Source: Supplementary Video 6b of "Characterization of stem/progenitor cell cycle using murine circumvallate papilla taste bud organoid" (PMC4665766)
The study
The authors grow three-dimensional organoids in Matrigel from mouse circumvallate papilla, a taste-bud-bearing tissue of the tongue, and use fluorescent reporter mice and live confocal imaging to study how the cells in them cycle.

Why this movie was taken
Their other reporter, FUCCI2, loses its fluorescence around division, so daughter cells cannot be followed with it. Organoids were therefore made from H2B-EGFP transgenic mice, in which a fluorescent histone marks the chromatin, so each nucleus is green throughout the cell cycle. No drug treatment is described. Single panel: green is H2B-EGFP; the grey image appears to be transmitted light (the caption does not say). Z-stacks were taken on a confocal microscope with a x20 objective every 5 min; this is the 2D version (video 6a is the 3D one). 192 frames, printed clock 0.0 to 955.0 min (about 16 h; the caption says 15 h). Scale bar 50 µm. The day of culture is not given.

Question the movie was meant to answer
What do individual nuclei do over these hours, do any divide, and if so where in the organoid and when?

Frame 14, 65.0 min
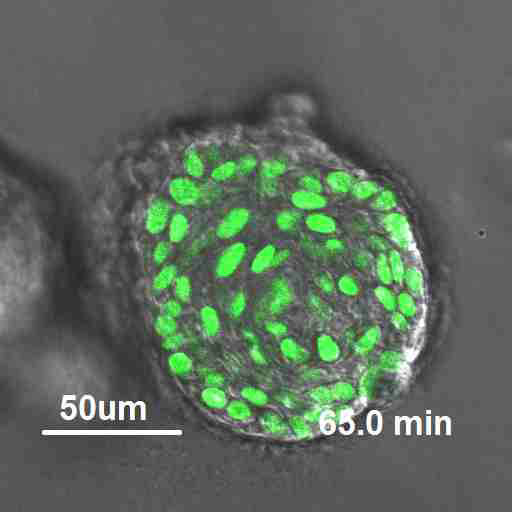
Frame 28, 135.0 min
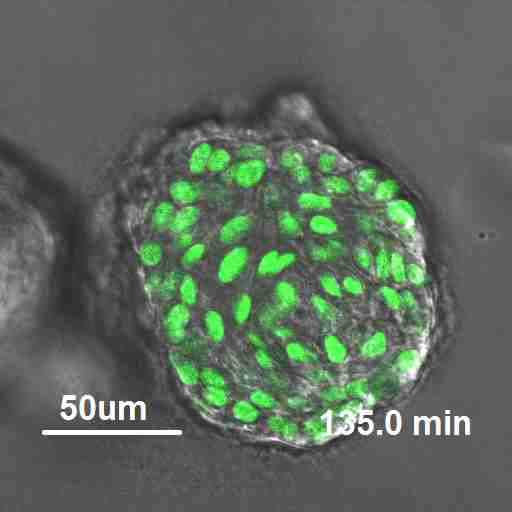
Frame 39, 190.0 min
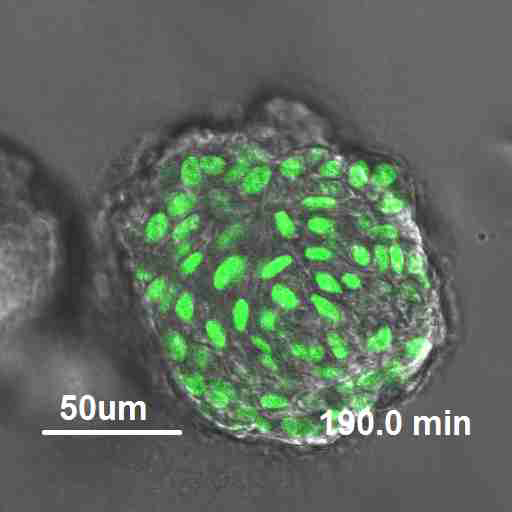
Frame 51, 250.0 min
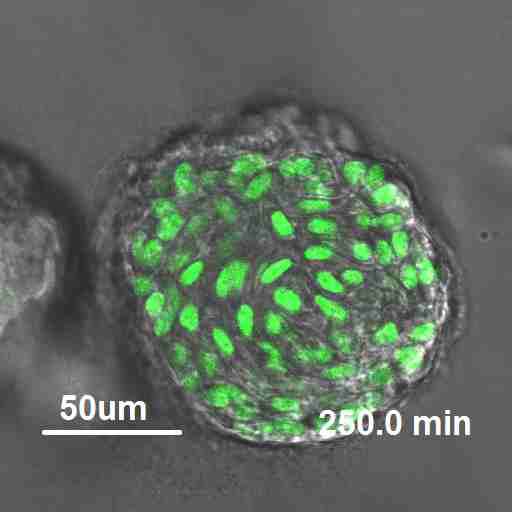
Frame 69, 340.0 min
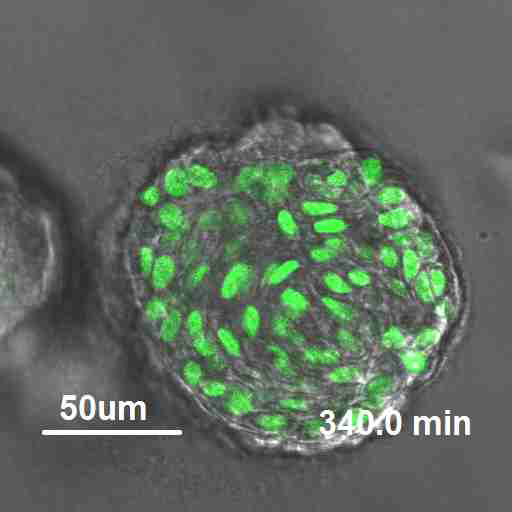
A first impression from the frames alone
The organoid turns as one body, reverses once, and its grey cap appears to be carried along. Frames: rim and inner nuclei turn together by about 9° one way to about 250 min, nearly stop, then turn the other way by about 40° by the end, with a pause near 565-735 min. New point: the grey bump or cap on the upper outline also seems to ride along. It leans slightly left up to about 215 min, then passes over the top toward the upper right by about 645 min, by eye through an angle similar to the nuclei. If so, the whole ball turns against its gel and cells are not streaming inside a fixed shell. Established: kidney epithelial cysts in Matrigel can rotate by collective migration. Inference: a single reversal fits crawling outer cells that switch direction better than one-way gel relaxation. Torsional recoil or tilt is still possible.

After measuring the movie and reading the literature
One taste organoid turns, then reverses
Over 16 hours one solid ball of taste-tissue cells turned about 9 degrees one way in its gel, stopped, then turned about 38 degrees back in two bouts, with its core, rim and outer shell moving together; two other organoids measured the same way did not turn.

Missing tests first: there are no beads, no inhibitors and no original z-stacks, so the cause of this motion cannot be tested here, and the motion did not repeat in the two other organoids measured.

The movie was made to see where nuclei divide. It also shows one organoid turning in its gel. Nuclear tracks gave about 10° anticlockwise between frames 18 and 54, then 20° clockwise to frame 120, almost nothing to frame 150, and a further 18° to the end. Block matching of the transmitted-light texture gave the same course and recovered synthetic turns correctly.

Comparing layers tells what kind of motion it is. Core, middle and rim turned 8-10° one way and 35-38° back. Core, rim and nucleus-free shell moved the same way as the middle in 44 of 44 steps; far gel followed at slope 0.06. Cap texture moved as rigid rotation predicts, about 20% less, although the cap changes shape. The 3D view of the same organoid shows its near face turning with the section. So this is not stage rotation, nor cells streaming inside a fixed shell. Some tilt is likely. Some slip is possible: the edge of the 3D view gave only half the angle, where measurement is poor.

Two FUCCI2 organoids turned by no more than 3.6° and 2.5° in any 16 h. The movie thinned to their interval and scale still showed its full rotation, so that absence is real. Whole-body turning is therefore 1 of 3 here and not a general property of these organoids. Within one of the non-turning organoids cells circle in the buds.

What drives the turn is inferred. The stop, reversal, pause and restart, and a speed within the authors' cell speeds, suit outer cells migrating together. Against this, the body also shifts about an off-centre pivot, a neighbour is close, and texture just outside the nuclei moves the same way with a gradual fall-off, which may be optical halo or dragged gel. A passive push is nearly as likely.

The paper does not report or plot this in the text and figures I looked at. It describes inner cells as relatively fixed; here they turn in the laboratory frame, which does not contradict being fixed relative to neighbours. Global rotation is known for mammary spheroids, chicken gut organoids and mammary alveoli, where reversals are rare. What is new is one well-measured case in taste tissue.

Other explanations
Passive torque from uneven growth, gel strain, or a push by the neighbouring organoid at the left: fits the off-centre pivot, the translation and the graded motion outside the nuclei; does not predict a pause and restart or a same-rate second bout, but is not excluded. 0.4. | Stage or camera rotation: far gel turns only +2.6° in total. 0.02. The early jump of about 20 px in frames 1-7 is translation only. | Cells streaming inside a fixed shell: shell moves with the nuclei in 44 of 44 steps. 0.04. Slip of about 12-20% at the shell is not excluded. | Tilt alone: a coherent in-plane angle at all radii and at the near face argues against it; tilt as an added component is likely, as few nuclear tracks last (48 of 975 reach 60 frames). Sole cause 0.03. | Elastic recoil of the gel: explains one reversal, not a net +29° past the start with a second bout. Counted within the passive rival.

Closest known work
Nearest: PMC10039078 (opened at passages): MCF10A spheroids in gel perform stochastic, coherent, persistent global rotations, tracked in 3D. Same: global rotation of a ball of epithelial cells. Differs: cell line, about 100 cells. | PMC6514079 (opened at passages): chicken intestinal organoids in Matrigel mostly rotate, and the authors ask why this is overlooked. Same: primary gut-type organoids in Matrigel. Differs: tissue; no layer-by-layer angles in the passages read. It cites rotating human gastric spheroids (Sebrell 2018, not opened). | PMC10903482 (opened at passages): human mammary alveoli in collagen rotate; reversal in 5% of analysed events. Same: rotation, rare reversal. Differs: tissue, matrix. | PMC12714399 (abstract only). Left as new: a multilayered taste organoid, its core turning with its rim, with reversal and pause, n = 1. No paper on rotation of tongue or taste organoids was found in two searches.

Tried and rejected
Against or unhelpful: 3b and 4b do not rotate, with a working positive control. Edge of 6a gives about half the angle (-5.3 / +7.9 / +1.1 / +8.7°); silhouette and overlapping depths probably bias it, but slip is not excluded. Near face turned more than the section in the first bout (-13.5 against -8.7°). Nuclear tracking in 6a gave only about a third of the angle, from crowded overlapping nuclei. Gel signal correlates 0.46 with the organoid and texture outside the nuclei moves the same way with a graded fall-off. Inner angles from nuclear tracks rest on 3-12 nuclei and were dropped. The dark-speck fiducial track failed by jumping to the organoid edge. First block-matching run returned nothing. A bright blob at the lower right of 6a stays nearly still; its depth and attachment are unknown.

